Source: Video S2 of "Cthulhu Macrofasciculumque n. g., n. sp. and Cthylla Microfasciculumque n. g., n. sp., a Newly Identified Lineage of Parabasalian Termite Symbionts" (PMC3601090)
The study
Lower termites carry communities of symbiotic protists in the hindgut, many of them parabasalians. The authors look at the smaller, little-studied flagellates in two termite species, describe them by light microscopy (and one of them also by scanning electron microscopy), and place them in a tree using small subunit ribosomal RNA sequences.

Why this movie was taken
It is part of the basic description of the flagellate the authors name Cthylla, from the hindgut of the termite Reticulitermes virginicus collected in Florida. Whole guts were dissected in Trager medium U and living cells filmed by differential interference contrast on a compound microscope. There is no stain, fluorescent marker or drug treatment; the blue tint is not a label. Single panel with black bars above and below. The first and last frames show different surroundings, so the file may join more than one clip. Other gut material may be in view. No clock or scale bar is visible in these two frames; frame interval and playback speed are not stated for this movie.

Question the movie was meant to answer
What is the overall shape of the living cell, and how are its flagella arranged and how do they move?

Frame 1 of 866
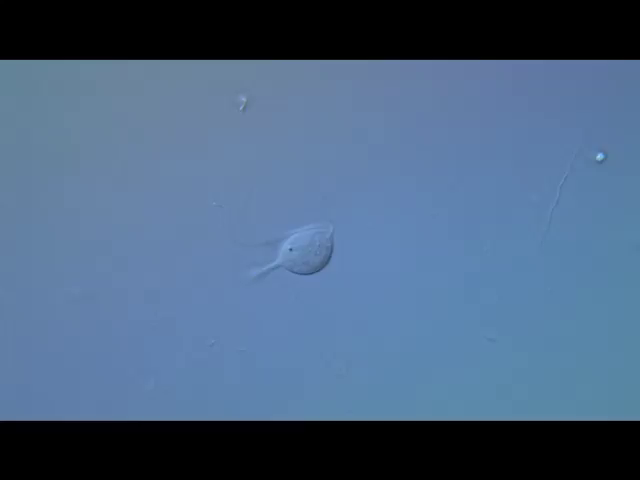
The subject is one living Cthylla, a parabasalian flagellate freed from the oxygen-poor hindgut of a wood-feeding termite. In parabasalians generally, flagella arise from basal bodies at the cell's anterior tip, and dynein slides the microtubules of each axoneme to bend it, pulling or steering the cell through gut fluid. A microtubule rod, the axostyle, runs back from the same region as an internal skeleton and often protrudes as a tail; hydrogenosomes, rather than respiring mitochondria, support ATP production. The movie asks how this plan is built here: the cell's outline, where its flagella attach, and how they beat.

At this moment the cell is plump and teardrop-shaped, with a smooth, intact surface. Fine strands run from its pointed end along one flank and trail past the opposite end, so the flagella are probably inserted at that point and swept backward. The narrow stalk at the rear is probably the axostyle tip, although its blurred end could include flagella or adhering material. The cytoplasm holds small granules, including one dark inclusion, possibly ingested; the nucleus cannot be identified with confidence. The wavy filament lying free nearby is probably a gut bacterium, perhaps a spirochete. One frame cannot show whether the flagella are beating or the cell is swimming.

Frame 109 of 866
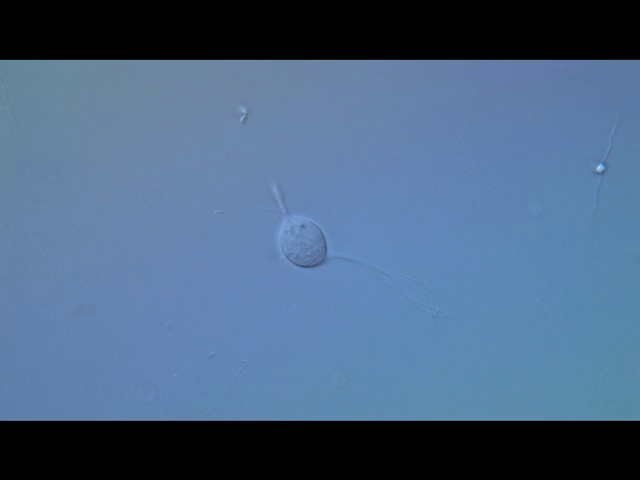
The flagella of Cthylla beat together as one bundle, and their one-sided strokes are turning the cell almost on the spot. They arise from a single anterior point, stay close together near the base and splay into four or five strands at the tips. Extended, they are a little over twice the length of the body. The bundle repeatedly reaches ahead of the cell, then bends from the base and folds back along the flank with the dark inclusion. The trailing flagella in my first note were therefore one phase of this beat, not a fixed posture.

In viscous fluid, a sweep to one side should push the anterior end the other way. Folds near frames 55 and 92 fit this: each swung the body 70–85 degrees, and it then drifted back by about 30, leaving a net turn of roughly a right angle with little travel. The rear stalk turned with the body and kept its shape, supporting an axostyle; its tip, fuzzy in most frames, tapers to a point when it comes into focus.

A short, faint filament also projects from the rear flank opposite the inclusion, beside the stalk. It turns with the cell and shifts posture within a few frames, so it could be a separate trailing flagellum or an attached bacterium.

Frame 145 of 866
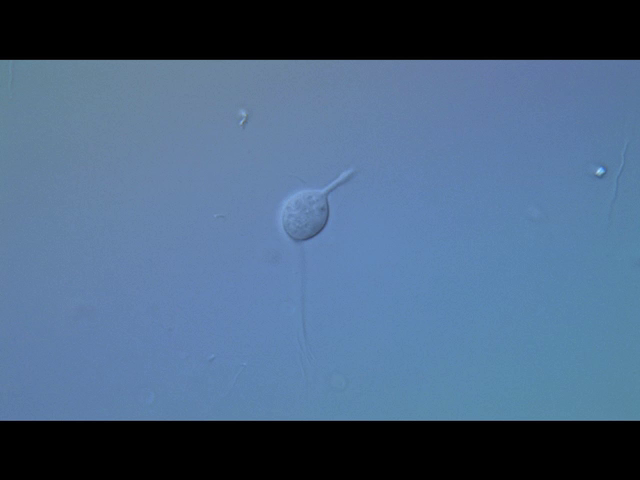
Cthylla's flagella work in unequal phases: a long, nearly straight reach ahead of the cell, then a quick sweep that turns it. For about half of this interval the bundle stayed extended and the body barely turned. Its base then arched back along one flank, and within roughly 12 frames the anterior end swung the other way and the bundle was pointing forward again, so the cell turned about 70 degrees. This supports the steering explanation. At the height of the bend the anterior end drew out into a small point, possibly soft cytoplasm deforming under the load.

The body also shifted about half its length tail-first, mostly as the flagella straightened, while nearby debris hardly moved. Re-extension probably pushes the cell back, undoing any forward pull. The rear stalk swung round with the body without visibly bending, as a stiff axostyle should. Dynein activity is presumably coordinated across the flagella, whether by coupling through the fluid or at their shared base.

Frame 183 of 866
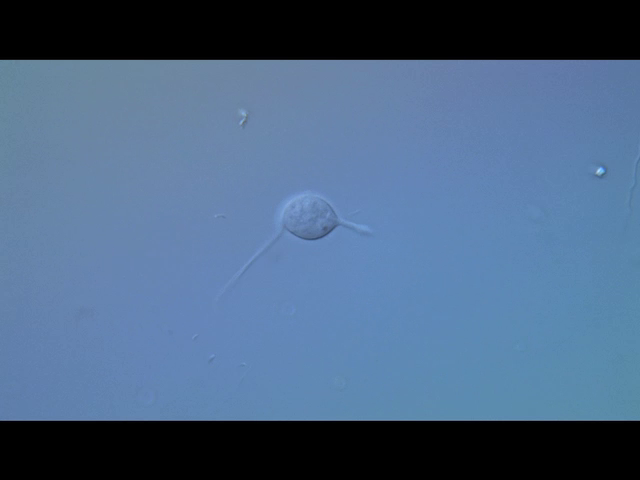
Cthylla has completed another hold-and-sweep cycle, and the slow phase proves not to be idle. For about two-thirds of the interval the flagella stayed extended but flexed gently, their strands separating and regrouping. Meanwhile the body turned back about 20 degrees and crept forward by perhaps an eighth of its length, so small bends along active axonemes probably give weak thrust.

The bundle then arched from its base toward the flank with the dark inclusion, and the anterior end swung the opposite way. Within about 13 frames the body turned roughly 80 degrees and the flagella reached forward again. As they straightened, the cell slipped tail-first by about a quarter of its length, cancelling its advance. This repeats the earlier recoil and suggests that the beat mainly reorients the cell here.

The rear stalk turned rigidly with the body, as an axostyle would. The short filament reappears beside it after the sweep, still on the flank opposite the inclusion, so it has been carried round with the cell; whether it is a trailing flagellum or an attached bacterium remains open.

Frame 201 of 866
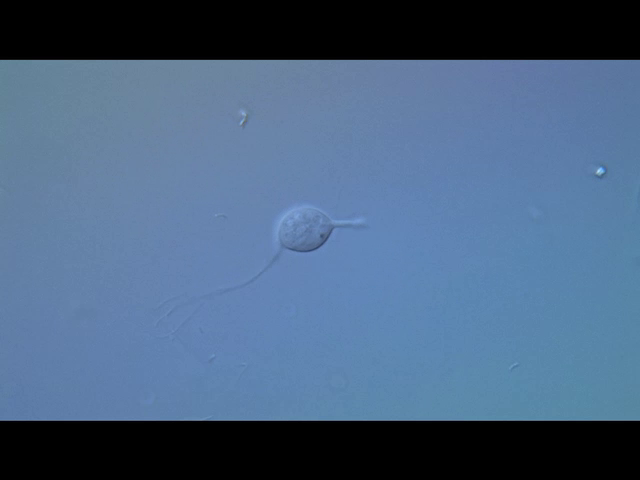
Cthylla is in the slow phase again, and its forward-held flagella are now pulling it ahead. A slight tail-first slip at the start, probably the end of the last recoil, gave way to a steady creep toward the flagellar side. The net gain is about a quarter of a body length, while nearby debris stayed put. The body also turned back roughly 20 degrees, so the drift seen in the previous hold repeats, supporting weak thrust from small bends.

Those bends are strongest in the outer part of the bundle. The base stayed close-knit and directed forward while the tips repeatedly hooked, spread and regrouped, ending in a broad curve with at least three separate strands. Dynein is presumably active along the axonemes; whether the bends travel from base to tip is unresolved.

The stalk turned with the body and stayed straight. The short filament beside it stayed with the cell, on the flank opposite the inclusion, while its angle changed from nearly parallel with the stalk to pointing outward within a few frames. It therefore moves independently of the anterior bundle, as a trailing flagellum or an attached motile bacterium could.

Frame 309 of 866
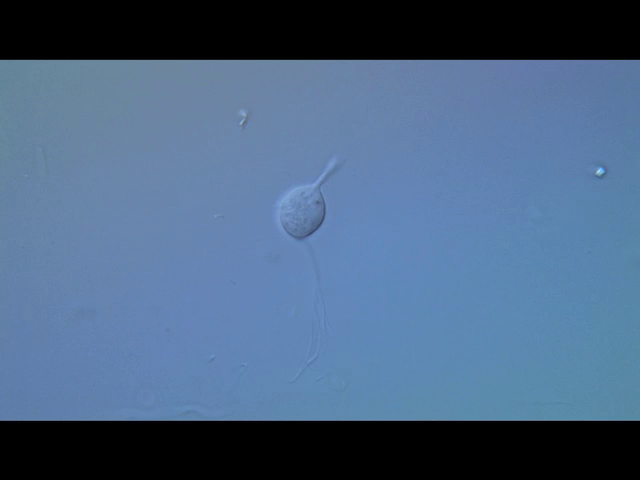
Cthylla has gone through three more fold-and-reach cycles, and because each turned it the same way, the cell has rotated about 310 degrees while shifting only about a quarter of its length. The folds came near frames 221, 256 and 288, so the cycle shortened from about 44 frames to 32–35. The first swung the body about 65 degrees and the next two about 140–150, with drift back of up to about 20 degrees between them, so sweep strength varies widely.

In the two stronger folds, the bundle curled tightly around the anterior tip and down the flank with the dark inclusion. Even when extended, it leaned toward that side. This bias suggests an asymmetric beat, perhaps set by the basal bodies' arrangement, and explains why turns add up rather than cancel. In Leishmania, an asymmetric base-to-tip beat likewise rotates the cell (PMC7595685).

Each re-extension pushed the cell tail-first, by roughly 0.2 of its length after the first fold and 0.4 after each of the stronger ones, strengthening the recoil interpretation. The stalk stayed straight throughout, consistent with a stiff axostyle. The short filament reappeared on the same rear flank after every turn, so it is attached to the cell.

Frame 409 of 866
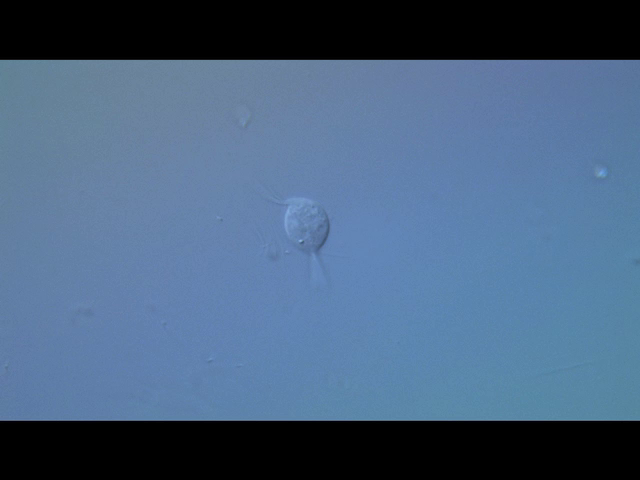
Cthylla is still steering in steps: two more turns in the same direction, each about 80 degrees, swung it through a net 135 degrees or so while it moved only about a quarter of its length. The cycle has lengthened to nearly 60 frames, with folds near frames 348 and 405, because the flagella stayed extended longer, tips separating and regrouping, while the body crept forward and drifted back by 10–20 degrees. In the latest turn the bundle bent from a blunt anterior corner toward the flank with the inclusion, the same one-sided stroke as before. These sweeps are weaker than the recent 140–150-degree ones, so both strength and timing vary from beat to beat.

The short filament near the stalk base is still carried round on the same flank, opposite the inclusion. The stalk turns with the body, and its end now appears as a fan. The fan appeared as the focus changed, and the tip tapered to a point in earlier, sharper views, so defocus is the likelier cause than adhering material.

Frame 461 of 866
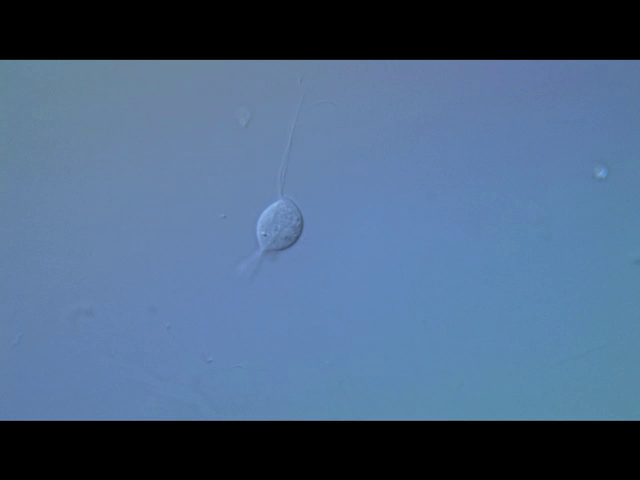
Cthylla adds one more steering step in the same direction, then pulls itself ahead. After a small recoil, the flagella stayed extended and the body hardly turned. Within about 10 frames they then folded from the base down the flank with the inclusion and the anterior end swung the other way, about 75 degrees, before relaxing by nearly 20. The body drew out to a point where the bundle attaches, and the outer flagella stood off the flank with hooked ends, so the sharpest bending is near the base.

Re-extension pushed the cell tail-first by roughly 0.4 body length. It then recovered about as much over some 17 frames, creeping toward the flagellar side as the outer strands flexed. Weak thrust can therefore offset a recoil when the hold lasts.

The stalk turned rigidly, and a faint line continues from it into the cytoplasm, probably the axostyle's internal shaft. Before and during the fold, the short filament again stood beside the stalk on the flank opposite the inclusion; it is out of view by the end, so its identity remains open.

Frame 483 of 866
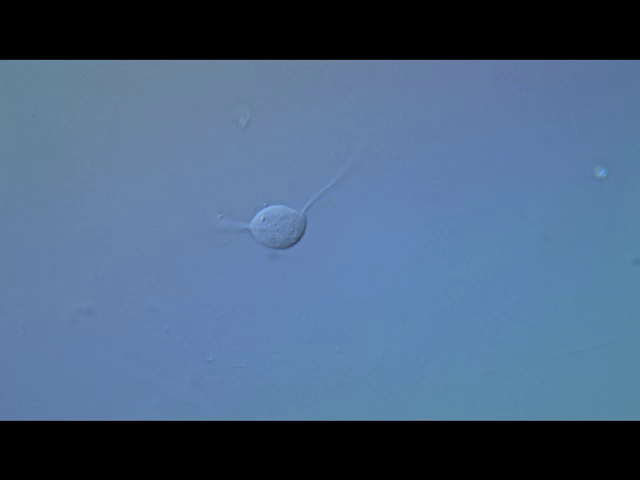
Cthylla takes another steering step the same way, turning about 60 degrees with almost no net travel, and this fold shows that the flagellar bend travels outward. During the hold the strands splayed and regrouped, but the body barely moved, so weak thrust does not always produce an advance. The bundle then curved sharply near its base toward the inclusion's flank. A few frames later its basal part lay back along that flank, and the curve had shifted outward, leaving at least three strands looped with their tips facing forward. This supports base-to-tip propagation, presumably as dynein activity shifts along each axoneme, and refines my view that bending is concentrated near the base.

The body advanced about a quarter of its length as the flagella swept back, then lost roughly as much as they re-extended. The fold is therefore probably a power stroke as well as a turn, largely cancelled by recovery. The anterior end again drew to a point under load and then rounded up, while the stalk stayed straight.

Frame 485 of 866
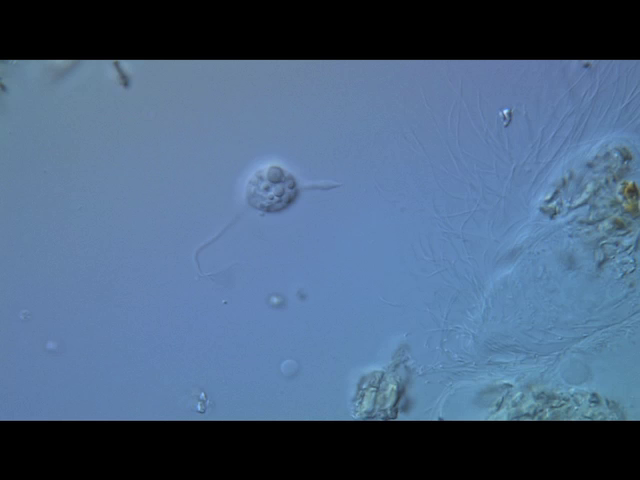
The movie has cut to what is probably a second Cthylla, so this is not a transformation of the first cell, and turning and travel must be counted afresh. The shared plan is clear: a rounded body, a flagellar bundle about twice its length and a stiff stalk on roughly the opposite side. Here the stalk swells slightly, then tapers to a clean point, as a protruding axostyle would. The first cell's stalk showed the same spindle and point when in sharp focus, which supports reading its fan as blur rather than adhering material.

The flagella run nearly straight from the body, then bend sharply in their outer half and hook back. This fits a bend that has travelled outward, but a single posture cannot prove it. The cytoplasm is crowded with rounded vacuoles, one especially large; they may hold food, or the cell may be swelling under stress outside the gut.

The much larger neighbour, with long flagella and wood-like particles inside, is probably a wood-eating hypermastigote such as Trichonympha.

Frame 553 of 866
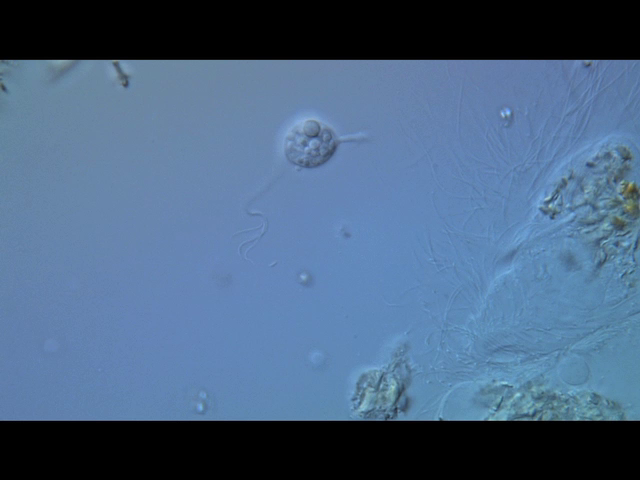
This Cthylla sends bends outward along its flagella without the large turns of the first cell, giving clearer evidence of base-to-tip propagation. The bend in mid-bundle became a hairpin farther out and shrank to hooked tips, leaving the bundle nearly straight. A new curve then formed near the base, folding several strands into loops, and moved outward as the base re-extended. Dynein activity presumably shifts along each axoneme in turn.

During the slow outward passage, the body barely moved relative to nearby particles and rocked only about 15 degrees. As the new bend formed, it jumped more than a body length away from its flagella within about 12 frames. Free particles jumped the same way: one closer to the large neighbour moved farther than the cell, and one farther away moved less. Uneven local flow can therefore explain the whole displacement, which is also opposite to the forward pull a fold gave the first cell. The flow's source is unclear.

The vacuoles show no obvious swelling. The stalk tip now looks forked rather than pointed, most likely because it has left sharp focus.

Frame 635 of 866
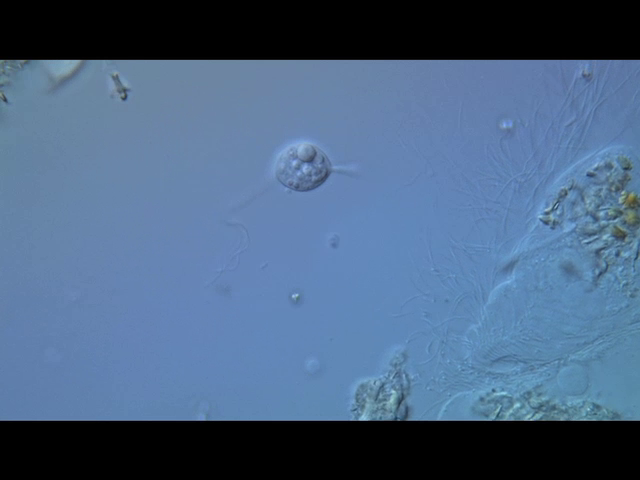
This Cthylla has completed about one slow beat cycle and returned almost to its starting pose, so its strokes here largely cancel. The mid-bundle bend moved outward until the flagella lay nearly straight with hooked tips, and the body drifted about 13 degrees. By frame 608 the bundle was folding from its base into a loop beneath the body, and this sweep swung the body back nearly 30 degrees, part of which was then lost. The base re-extended while the curve moved outward again, further supporting base-to-tip propagation. Folds came roughly 80 frames apart, against 30–60 in the first cell, if both clips play at the same rate.

Measured against neighbouring particles, the fold drew the body up to a fifth of its length toward the flagellar side, and much of that was lost on re-extension. This fits a power stroke and recoil, and suggests that the earlier jump was mostly flow. The basal bundle drops out of focus after re-extension, so the beat is probably not confined to one plane. The stalk stayed straight and turned with the body, and the vacuoles did not visibly swell.

A short filament beside the stalk comes and goes on one rear flank, much like the first cell's. Finding it on both cells makes a stray strand less likely.

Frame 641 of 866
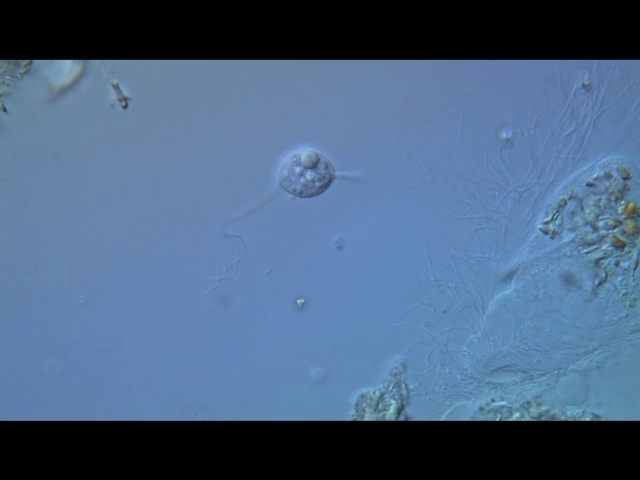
Cthylla's bundle is in its slow phase, with an existing bend passing outward and no new fold at the base. The basal part still runs out as a close-knit strand and, coming back into focus, shows an S-shaped reversal leading to the splayed tips. The bend sits slightly farther from the body, which fits slow base-to-tip travel, but six frames are too few to prove it.

The body is passive at this point. It does not turn, its stalk keeps its angle, and most of its shift is shared with its surroundings. Beyond a slow drift of the whole field, Cthylla and nearby free particles jolted together away from the large neighbour, then back toward it, so fluid carried them. The neighbour's many flagella change posture over the same frames and may be stirring that fluid, a possible source for the earlier unexplained jump, though movement of the preparation is not excluded. Relative to those particles, Cthylla gained less than a tenth of its length, too little to count as swimming.

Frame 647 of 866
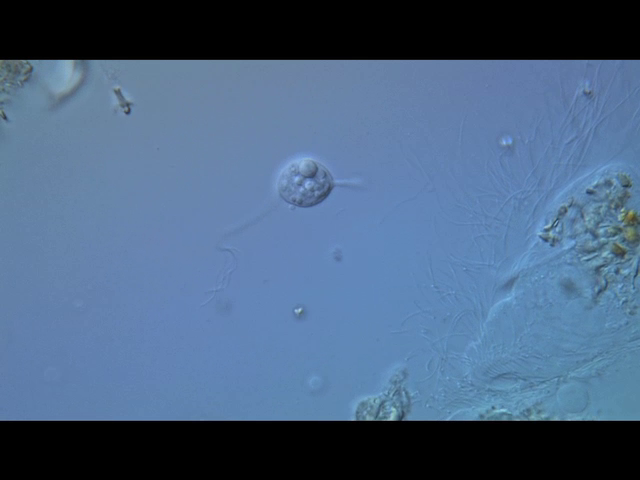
Cthylla's bundle is still in its slow phase, and the bend is now visibly travelling outward along it. The straight, close-knit basal part lengthens as the sharp bend moves roughly a tenth of a body length farther from the cell. The curve beyond it shifts the same way and flattens, while the tips hardly change their distance from the body. That pattern strengthens the case for base-to-tip propagation, presumably with dynein activity shifting along the axonemes; no new fold has formed at the base.

This slow wave brings no detectable thrust. Cthylla gains nothing relative to nearby free particles, and its body and stalk do not turn. The cell and those particles again jolt together away from the large neighbour and partly back, while the neighbour and other debris do not share the jolt. Local fluid flow is therefore a better explanation than movement of the whole preparation, which I had left open. The neighbour's flagella remain a plausible but unproven source.

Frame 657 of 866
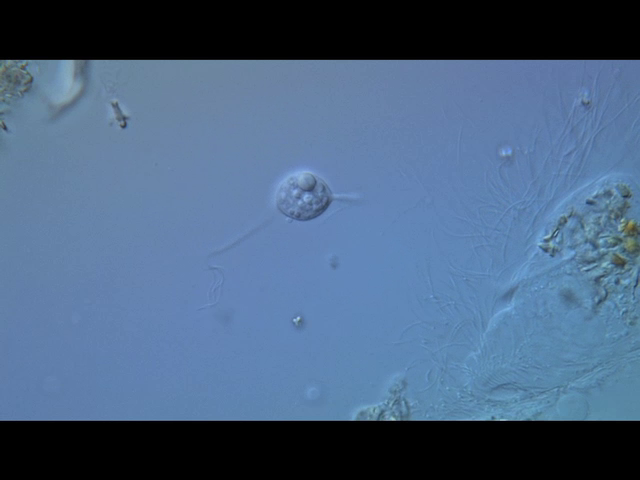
Cthylla is still passing the same bend outward along its bundle. The straight basal part lengthens by about a sixth of a body length, while the hooked outer part shortens and the tips stay nearly the same distance from the cell. That is what base-to-tip travel predicts, and the bend keeps roughly the pace of the last interval. At least three strands share the curve, so their axonemes remain coordinated; no new bend has formed at the base.

The wave still yields little swimming: the body and stalk keep their angle, and most of the cell's displacement is shared with nearby particles and the drifting field. Cell and particles again jolt together, this time first up past the large neighbour's flagellated side and then back, while the neighbour drifts smoothly. This back-and-forth fits oscillating local flow, plausibly from the neighbour's moving flagella, though no single stroke can be matched to a jolt.

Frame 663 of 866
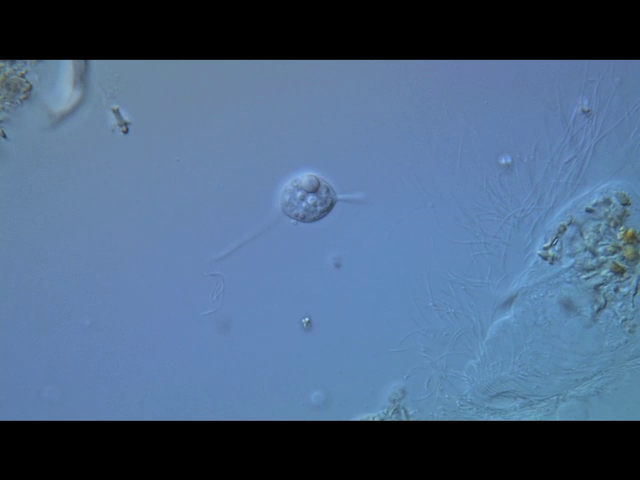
Cthylla is still passing the same bend toward its flagellar tips, without starting another at the base. The straight basal part lengthens by only about a tenth of a body length and the hooked outer part shortens slightly, so the wave is nearing the end of the bundle. The strands in the hook stay together, as coordinated axonemes should.

The body is again carried rather than swimming. Between two successive frames it jumps toward the large neighbour together with nearby free particles, one of which moves farther than the cell, and none has returned by the end. The neighbour and the debris beyond Cthylla share only the slow field drift. Local flow therefore still explains the displacement, with the neighbour's shifting flagella a plausible source. The stalk and body hold their angle, so the late part of this wave gives no detectable steering.

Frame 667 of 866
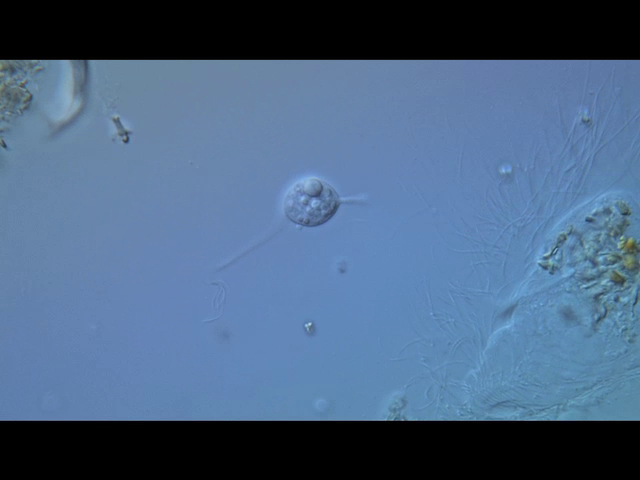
Cthylla's bundle is still in its slow phase, with the same bend held close to the flagellar tips and no new fold at the base. The strands remain hooked together as a narrow loop. The straight basal part appears only a few hundredths of a body length longer, so these few frames add no clear evidence of wave travel.

The body again shows no measurable swimming. After first sharing the smooth field drift, it shifts slightly toward the large neighbour together with two nearby particles, by roughly a tenth of a body length or less. The hooked outer flagella and a blurred particle beside them mostly follow the field drift, suggesting that the flow is uneven across the length of this one cell. A gap opening between body and tips therefore need not reflect active extension.

A particle nearer the neighbour, among or beside its flagella, does not share the shift either, which leaves the neighbour unproven as the flow's source. The stalk keeps its angle.

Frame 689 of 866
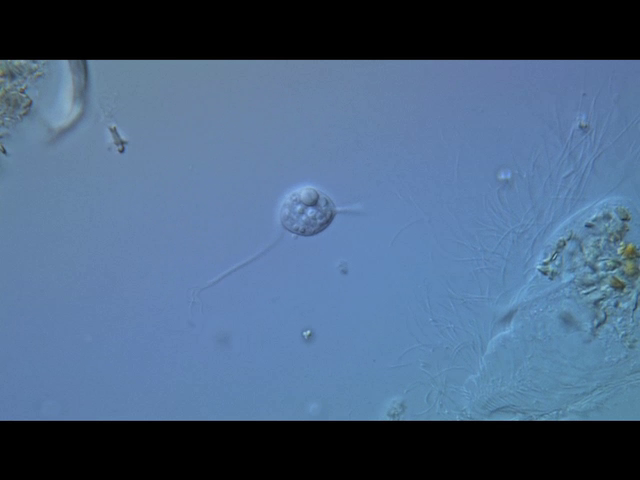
Cthylla's bundle is still finishing the same slow wave, and the outward travel that my last note could not confirm is now clear. The straight part is about a fifth of a body length longer, while the hooked end has shortened and opened into separate, curling strands. The tips stay at nearly the same distance from the body, as expected for a bend running out along axonemes of fixed length. The basal part is back in focus with a shallow curve, which could be an early stage of the next bend, but no fold has formed.

Steering remains negligible and thrust weak: the stalk keeps its angle, and the cell gains only about a tenth of its length on nearby particles. Added to the small changes since frame 641, that makes roughly a fifth of a body length toward the flagellar side. This would fit the weak pull seen in the first cell's holds, although uneven flow could also produce it. Cell and particles jolt back and forth together, most strongly around frame 685, by roughly a third of a body length. The flagellar ends move less, and a blurred particle, probably at another depth, does not join in. The flow therefore appears local and uneven, still without a proven source.

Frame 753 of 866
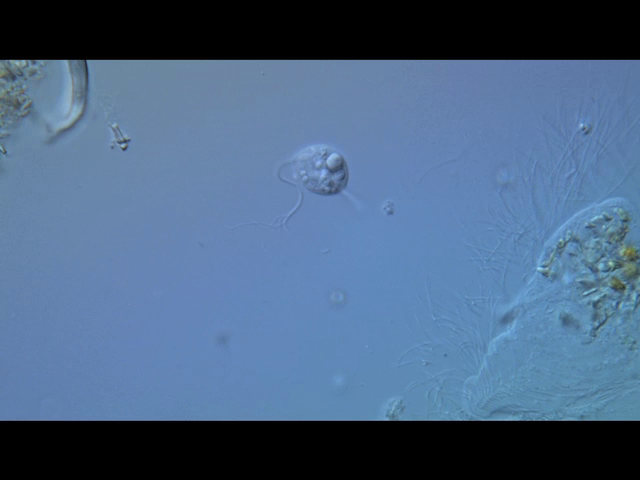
Cthylla now starts a new beat, so the shallow basal curve in my last note was probably its beginning. By frame 710 the base had folded beneath the body, and over about 20 more frames the curve moved outward as the strands splayed, again supporting base-to-tip propagation. Another basal fold was complete by about frame 750, only some 40 frames later. The roughly 80-frame cycle I gave this cell is therefore not fixed.

Both folds are steering strokes: each time the anterior end swings away from the swept flagella and the body and stalk turn about 25 degrees. About 10 degrees were lost after the first, leaving a net turn of 40. In sharper focus, the bundle arches from a pale, slightly drawn-out end opposite the stalk, the best view yet of anterior insertion in this cell.

The body also shifts most of a body length, but nearby free particles move at least as far while the large neighbour stays put, so flow probably carried it. The short filament again shows beside the stalk, on the same flank as before, keeping a trailing flagellum possible.

